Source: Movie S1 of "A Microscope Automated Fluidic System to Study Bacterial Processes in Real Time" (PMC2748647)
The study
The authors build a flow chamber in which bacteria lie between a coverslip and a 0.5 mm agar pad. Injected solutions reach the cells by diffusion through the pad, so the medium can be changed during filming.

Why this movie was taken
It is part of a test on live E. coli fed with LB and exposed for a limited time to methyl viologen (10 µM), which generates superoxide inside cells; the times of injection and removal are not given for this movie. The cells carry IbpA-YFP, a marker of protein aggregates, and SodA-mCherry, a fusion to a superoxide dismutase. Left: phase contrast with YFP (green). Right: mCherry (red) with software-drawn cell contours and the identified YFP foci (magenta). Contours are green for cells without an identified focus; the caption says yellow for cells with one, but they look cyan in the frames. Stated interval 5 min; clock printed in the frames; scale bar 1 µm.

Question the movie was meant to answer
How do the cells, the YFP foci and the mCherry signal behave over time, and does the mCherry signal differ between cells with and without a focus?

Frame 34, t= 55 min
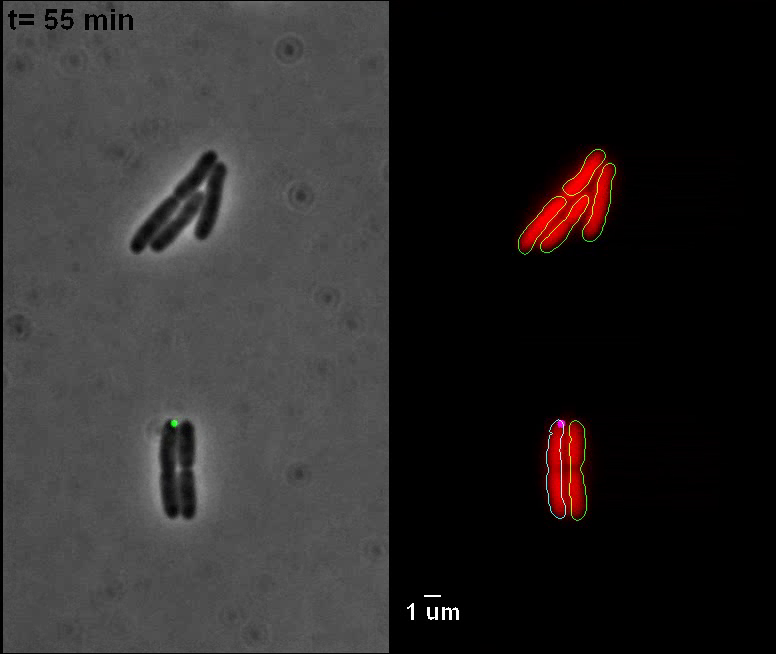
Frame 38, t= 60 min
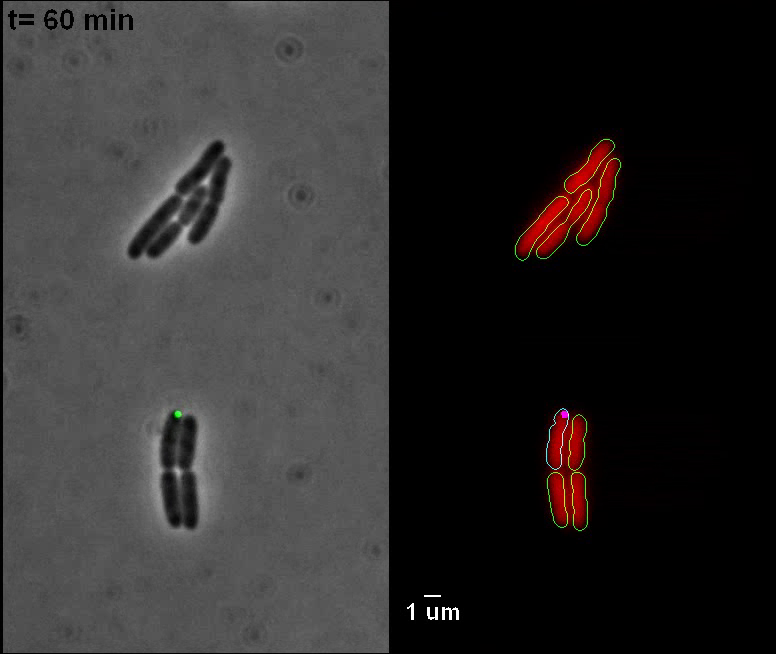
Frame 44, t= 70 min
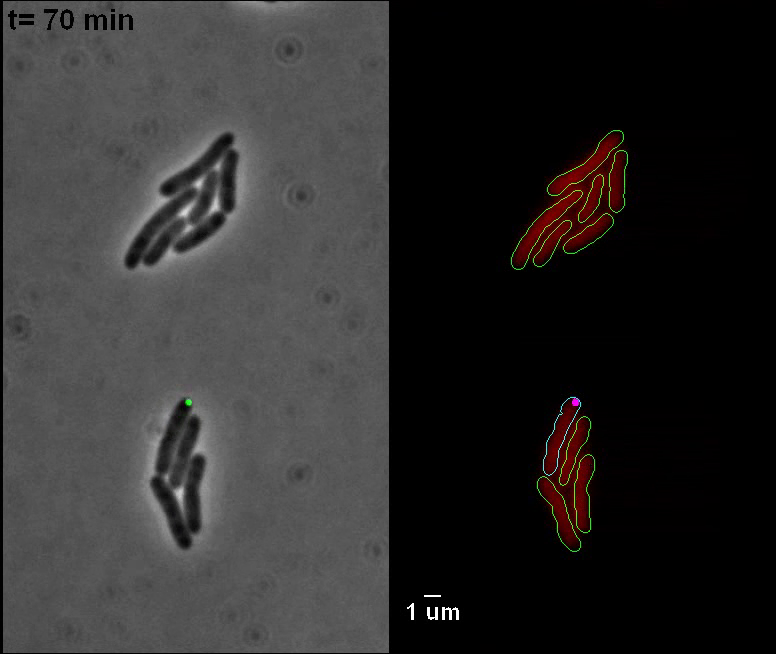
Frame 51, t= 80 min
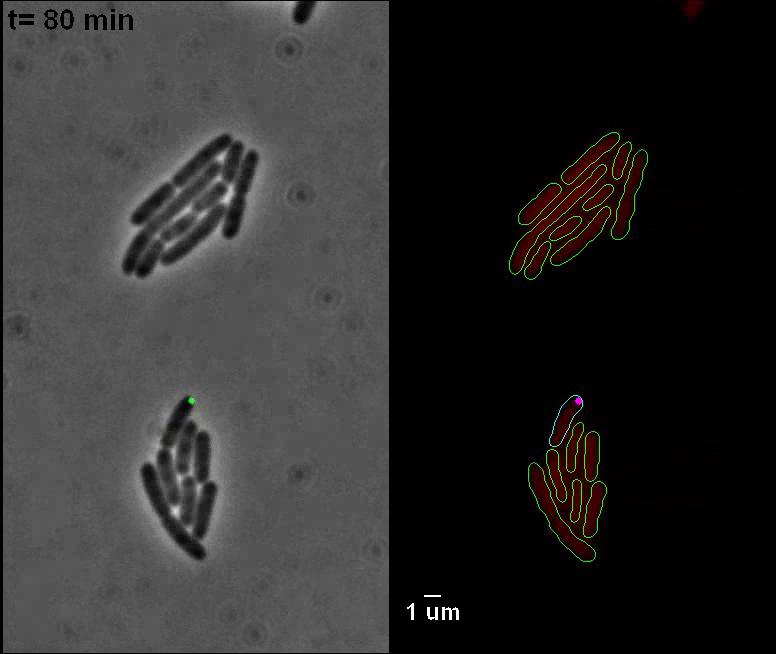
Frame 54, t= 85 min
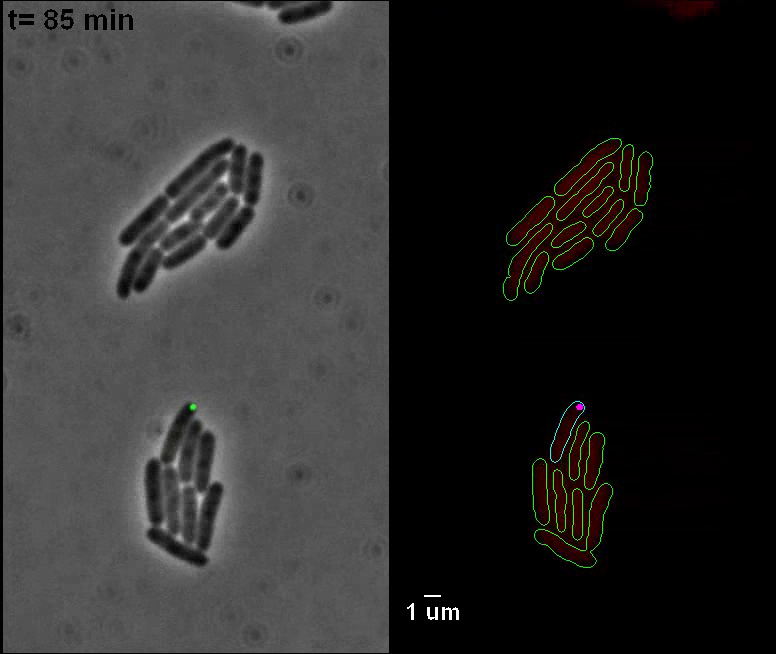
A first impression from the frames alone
SodA-mCherry falls faster than growth can dilute it, then the extra loss stops. Seen: the signal is level at 45-55 min, then drops in every cell at once from 60 to 75 min by more than the roughly 25 min doubling would dilute it. By 80 min the fall is close to dilution alone. Known: a stable protein whose synthesis stops should fall only by growth, and late-maturing mCherry should soften the fall. Inference: a loss limited in time could mean brief proteolysis of the fusion, a change in maturation or brightness when the medium is exchanged, or a change in exposure or display. Bleaching at a fixed rate per exposure fits poorly because the loss eases. It matters because the decline would otherwise be read as the rate at which the superoxide defence shuts off.

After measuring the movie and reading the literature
Red signal fades faster than cell growth explains
In one film of two small bacterial families, a red-tagged stress-defence enzyme fades for about 15 minutes faster than growth alone would dilute it; the extra loss then weakens rather than stopping, and its cause (bleaching, imaging or destruction of the protein) was not tested.

The tests that would identify a cause (raw images, a constitutive mCherry strain, changed exposure, translation block, protease mutants, an immunoblot) cannot be run on this movie. What follows concerns one film of two bacterial families, in display brightness.

Bacteria given a short dose of methyl viologen make more SodA, an enzyme that removes superoxide. Once synthesis stops, a stable protein should thin out only as fast as the cells grow. Cell area doubled every 25 min, so brightness should fall by about 12% every 5 min.

From 60 to 75 min it fell by about 26% per 5 min, three times running. Matched to their own precursors, 10 of 10, 9 of 9 and 10 of 10 cells fell faster than dilution. Without tracking, all 11 cells at 75 min were dimmer than growth could have made even the dimmest cell of 60 min. Both families and a phase-contrast mask agree. That half of the finding is confirmed.

The claimed stop is not. The pause is a single interval, 75-80 min, in which 5 of 13 cells still fell too fast; afterwards the excess returned in 12 of 12, 13 of 18 and 16 of 19 cells. The loss eases. However, the black level is unknown: an offset of 15-20 units would make the later excess vanish, as the first reader proposed, while leaving an early excess of 11-12%. A strong display curve could instead shrink the early excess to 2%.

The paper's Fig. 3A and 3B plot the same fall. My readings of four lineages start near 0.74 per step and end near 0.82, against 0.876 for dilution. That argues against a pure display effect, but Fig. 3C is this same lineage, so the plot may not be independent. The passages read do not discuss excess loss or give a bleaching correction.

I favour shutoff, dilution and ordinary bleaching, steepened early by an imaging factor, at about 50%. Against this, constant bleaching fits less well than a loss limited to about 12 min, and no imaging fault was found in phase contrast. Brief proteolysis stays possible; no paper found reports it for SodA, and the known proteolytic switch concerns the regulator SoxS. Medium exchange is awkward, because the figure marks removal some 50 min before the fall.

The nearest study, of arabinose shutoff, models growth, maturation and bleaching explicitly. The lesson here is cautionary: do not read this fade as the rate at which the defence switches off.

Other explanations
1. Brief proteolysis of the fusion, about 15%. FOR: early excess in 29 of 29 matched cell steps, 60-75 min; time-limited model preferred, and with an offset of 15-20 the loss does end. AGAINST: most E. coli proteins are not degraded in exponential growth; no regulated SodA degradation found. Untested.
2. Display gamma, about 15%. FOR: if display = linear squared, the 60-75 excess is only 2% per 5 min. AGAINST: plotted intensities also fall faster than dilution, but Fig. 3C shows the same lineage, so the plot may include this field and is not an independent replicate.
3. Maturation or brightness change on medium exchange, about 10%. AGAINST: Fig. 3 marks MV at about 5-15 min and the fall after about 67 min; late maturation would slow the fall. An unreported exchange is possible.
4. Dilution plus black offset only, about 5%: worst fit, AIC 36 vs 11; 8.5% per 5 min excess remains at offset 33. Clipping does distort times after 95 min.
5. Multi-exponential bleaching, about 5%: mCherry bleaches biexponentially, but at kW/cm2.
6. Residual basal synthesis easing a constant loss: signal ends below its start (4.4 vs 11.7), so not large.

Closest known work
Nearest: PMC3935871 (opened, passages). Same: homogeneous single-cell shutoff of a fluorescent reporter in E. coli microcolonies after an inducer is removed, with a model containing per-cell growth, maturation and an explicit bleaching time. Differs: arabinose regulon, GFP. Left as new: only the size and time course of an uncorrected excess loss for SodA-mCherry, not a mechanism.
PMC2748647 (source, opened): plots the decline.
PMC13034455 (opened, passages): biexponential mCherry bleaching at high laser power.
PMC7857536 (opened, passages): most E. coli proteins lost by dilution only; half-life tables, hence SodA, not available to me.
PMC11246515 (opened, passages): global turnover; cites SoxS proteolysis, the regulator, not SodA.
PMC12974527 (opened, passages): SoxS named, no SodA hit.
PMC2064960 (opened, passages): paraquat induction of sodA mRNA; no removal phase found.
PMC3951346 (abstract opening only): theory of SodA response timing.

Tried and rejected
Mask artefact: contours, cores and phase mask agree; phase defocus: sharpness stable; single-family effect: both match. Repeated frames: several copies per time point, values agree. Complete stop at 80 min in every cell: 5 of 13 matched cells disagree, and excess returns. Pure dilution plus offset. Model choice rests on 10 time points and an error model I chose, so AIC differences are weak. Fig. 3B values are eye readings, about +/-5 units. Overlap matching loses 7 cells at 80-85 min. Movie S2 and the YFP overlay cannot serve as controls.

